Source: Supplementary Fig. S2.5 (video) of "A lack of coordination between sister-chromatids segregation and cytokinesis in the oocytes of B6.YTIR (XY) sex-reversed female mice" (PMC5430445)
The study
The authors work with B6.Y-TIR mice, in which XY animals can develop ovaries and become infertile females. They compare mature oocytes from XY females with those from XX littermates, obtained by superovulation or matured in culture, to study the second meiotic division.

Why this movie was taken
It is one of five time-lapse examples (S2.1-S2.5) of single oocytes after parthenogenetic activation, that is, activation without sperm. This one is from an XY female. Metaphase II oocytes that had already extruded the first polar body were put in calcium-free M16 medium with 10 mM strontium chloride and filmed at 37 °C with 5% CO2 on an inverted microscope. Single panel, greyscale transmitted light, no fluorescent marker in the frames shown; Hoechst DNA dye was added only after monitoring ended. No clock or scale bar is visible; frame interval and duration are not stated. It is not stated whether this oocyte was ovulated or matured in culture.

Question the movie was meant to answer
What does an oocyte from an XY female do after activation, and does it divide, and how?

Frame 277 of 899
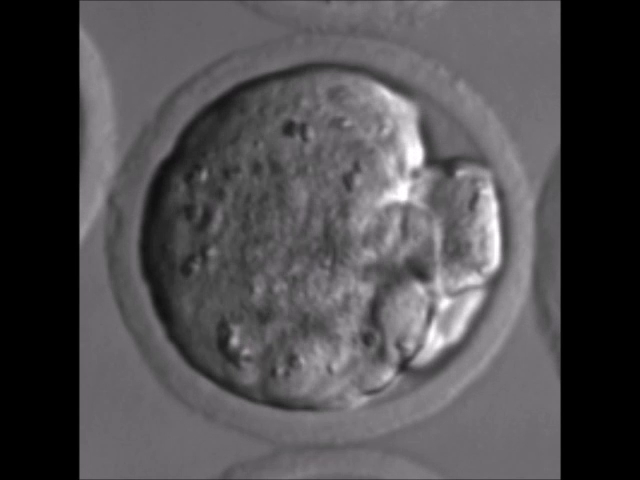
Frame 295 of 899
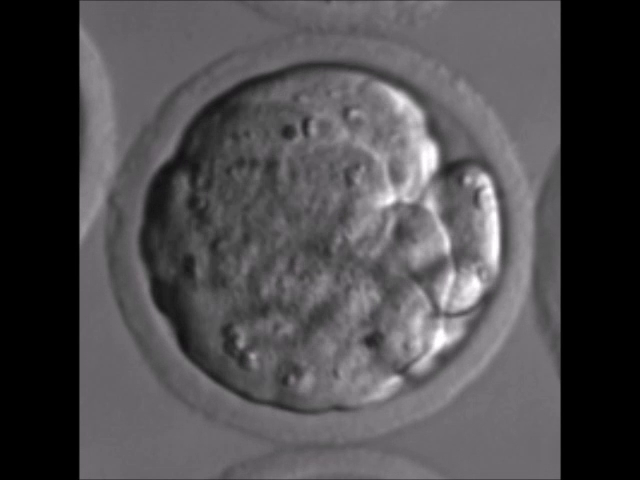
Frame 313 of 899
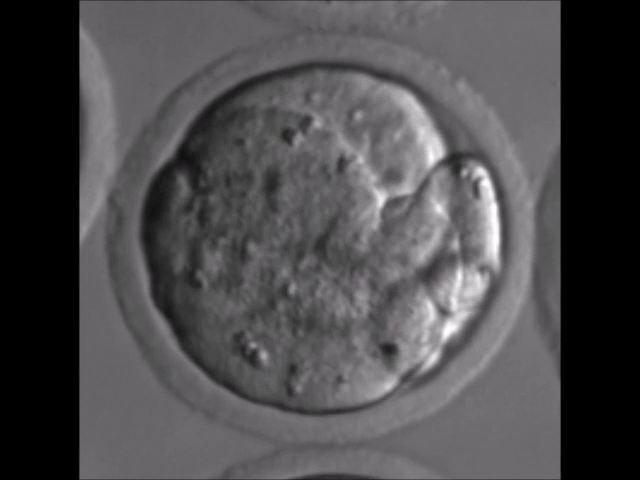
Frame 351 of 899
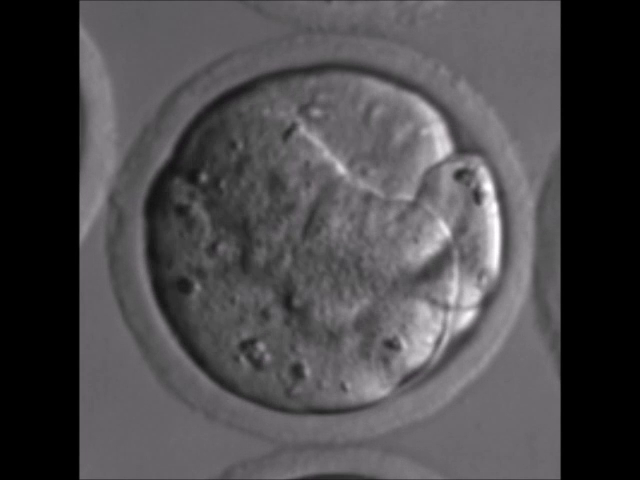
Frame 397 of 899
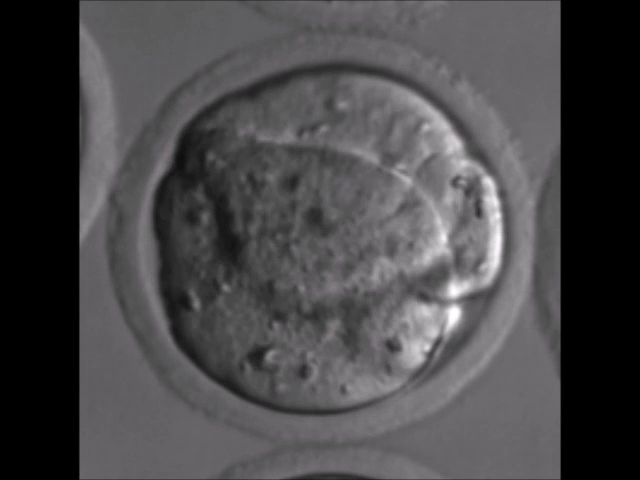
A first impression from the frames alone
The activated egg appears to divide into two large cells instead of budding a small second polar body. Seen: a fold starting at the polar body contact (277-295) becomes a long boundary behind the shoulder (313-351) and reaches the opposite margin by 407-423. The scalloped far side then resolves into one cleft (433-458), and two convex, overlapping cells persist to 891. Known: an activated mouse egg normally pinches off a small second polar body over a peripheral spindle. Inference: the cleavage plane was set by a deep or detached spindle, or division signals were not confined to one cortical cap. Because the daughters overlap, their volume ratio is uncertain, and sealing and chromosome segregation are unseen.

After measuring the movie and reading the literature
Activated XY egg splits into two large cells
In this one movie, an egg from an XY female mouse, activated without sperm, forms two large cells instead of pinching off a tiny polar body, which is what the authors themselves say it shows.

The tests that would settle the cause (spindle, DNA and actin in the dividing egg, a z-stack, dye passage between daughters) cannot be run on this single-plane movie, so the claim is limited to the shape of one egg.

A mouse egg that resumes meiosis normally discards half its chromatids in a tiny second polar body (established knowledge). This XY egg does not. The first polar body indents and appears to split (241-277), and the egg surface beside it folds (259-277). The whole outline scallops (295), and a bright boundary crosses the egg by about 397-423. One cleft remains, and two large convex cells persist to the end. The file repeats images, about 108 distinct among 450 decoded, but the division spans many of them. Ellipse fits at frame 717 give an area ratio near 0.7 and a rough volume ratio of 0.57-0.66. The summed proxy exceeds the starting egg, so only 'two large, somewhat unequal cells' is safe.

None of 4 companion movies does this: the XX egg extrudes a small body and three other XY eggs show no egg-wide cleavage. They were selected as different outcomes, so they give contrast, not frequency.

The finding is the authors' own. The supplement captions the movie as symmetric cell division, Fig. 5A shows stills, and Fig. 5D plots the class. The text gives 4.8% of ovulated XY oocytes, and the Discussion links it to spindles leaving the cortex.

Several results speak against wider claims. Fig. 5D has a small XX bar for ovulated eggs, although the text says XY only, unless that sentence covers just in vitro matured eggs. With inferred counts the XX-XY difference is not significant (Fisher 0.35, 0.12, pooled 0.067). The end-point Hoechst panel has several foci and a lobed light image, so a clean chromosome split is not shown and fragmentation is possible. XY eggs with displaced spindles in Fig. 6 formed several pronuclei without splitting in two, and normal meiosis II eggs with central DNA-bead spindles made no furrow (PMC3179692). A deep spindle alone may therefore be insufficient; contraction freed from one cap is at least as good but equally untested.

Symmetric meiosis I divisions after cAMP elevation or Cdc42 inhibition are documented. Observation confirmed, interpretation partly supported, already reported in the source: low interest.

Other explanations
1. Fragmentation that happens to leave two large pieces, about 25%. For: many lobes at 277-313, a scalloped outline, and about five bright foci in the low-resolution end-point Hoechst panel, whose paired light image is lobed. Against: the lobes resolve into one cleft, and the two cells stay smooth and convex to 891. Foci may include polar body DNA.
2. Incomplete cleavage with a cytoplasmic bridge, about 10%. For: sealing is unseen in a single focal plane, and no test of it is possible here. Against: the boundary and cleft persist.
3. Precocious mitotic cleavage after meiosis, about 3%. For: two large cells are its normal product. Against: no clear pronuclei before the furrow, and no earlier second polar body, in the frames viewed.
4. Focus or overlap artefact, about 2%. For: the cells overlap and some frames jump. Against: the outer contour itself is notched from 433 on.

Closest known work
Nearest: PMC5430445 (source, opened). Same event, named, illustrated and counted; nothing of the reported finding is left as new.
PMC3256179 (opened, passages): raised cAMP makes mouse oocytes divide symmetrically with central chromosomes; same outcome, but meiosis I and drug-induced.
PMC3690527 (opened, passages): Cdc42 inhibition gave symmetric cleavage in 19/103 oocytes at meiosis I; at meiosis II it blocked second polar body protrusion and eggs were mainly binucleate, so differs.
PMC3179692 (opened, passages): central DNA-bead spindles at meiosis II gave no furrow (15 eggs), an opposing result.
PMC4074394 (not opened, abstract only): DMSO gives 2-cell-like MII oocytes during maturation.
PMC8448345 (opened; the search words matched only its reference list): spindle rotation at meiosis II; no symmetric-division result found by that search.

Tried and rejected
Focus or overlap artefact: rejected, the outer contour is notched. Repeated frames: real and limiting, but the division spans many distinct images. Exactly equal daughters: not supported; fits give roughly 0.57-0.69 and the proxy does not conserve volume. Clean two-way chromosome split: not supported by the Hoechst panel. XY-only event: not established. Times or speeds: not computed, no frame interval found. Not run: the S3 movies and any 3D or sealing test; the tool calls were used up.

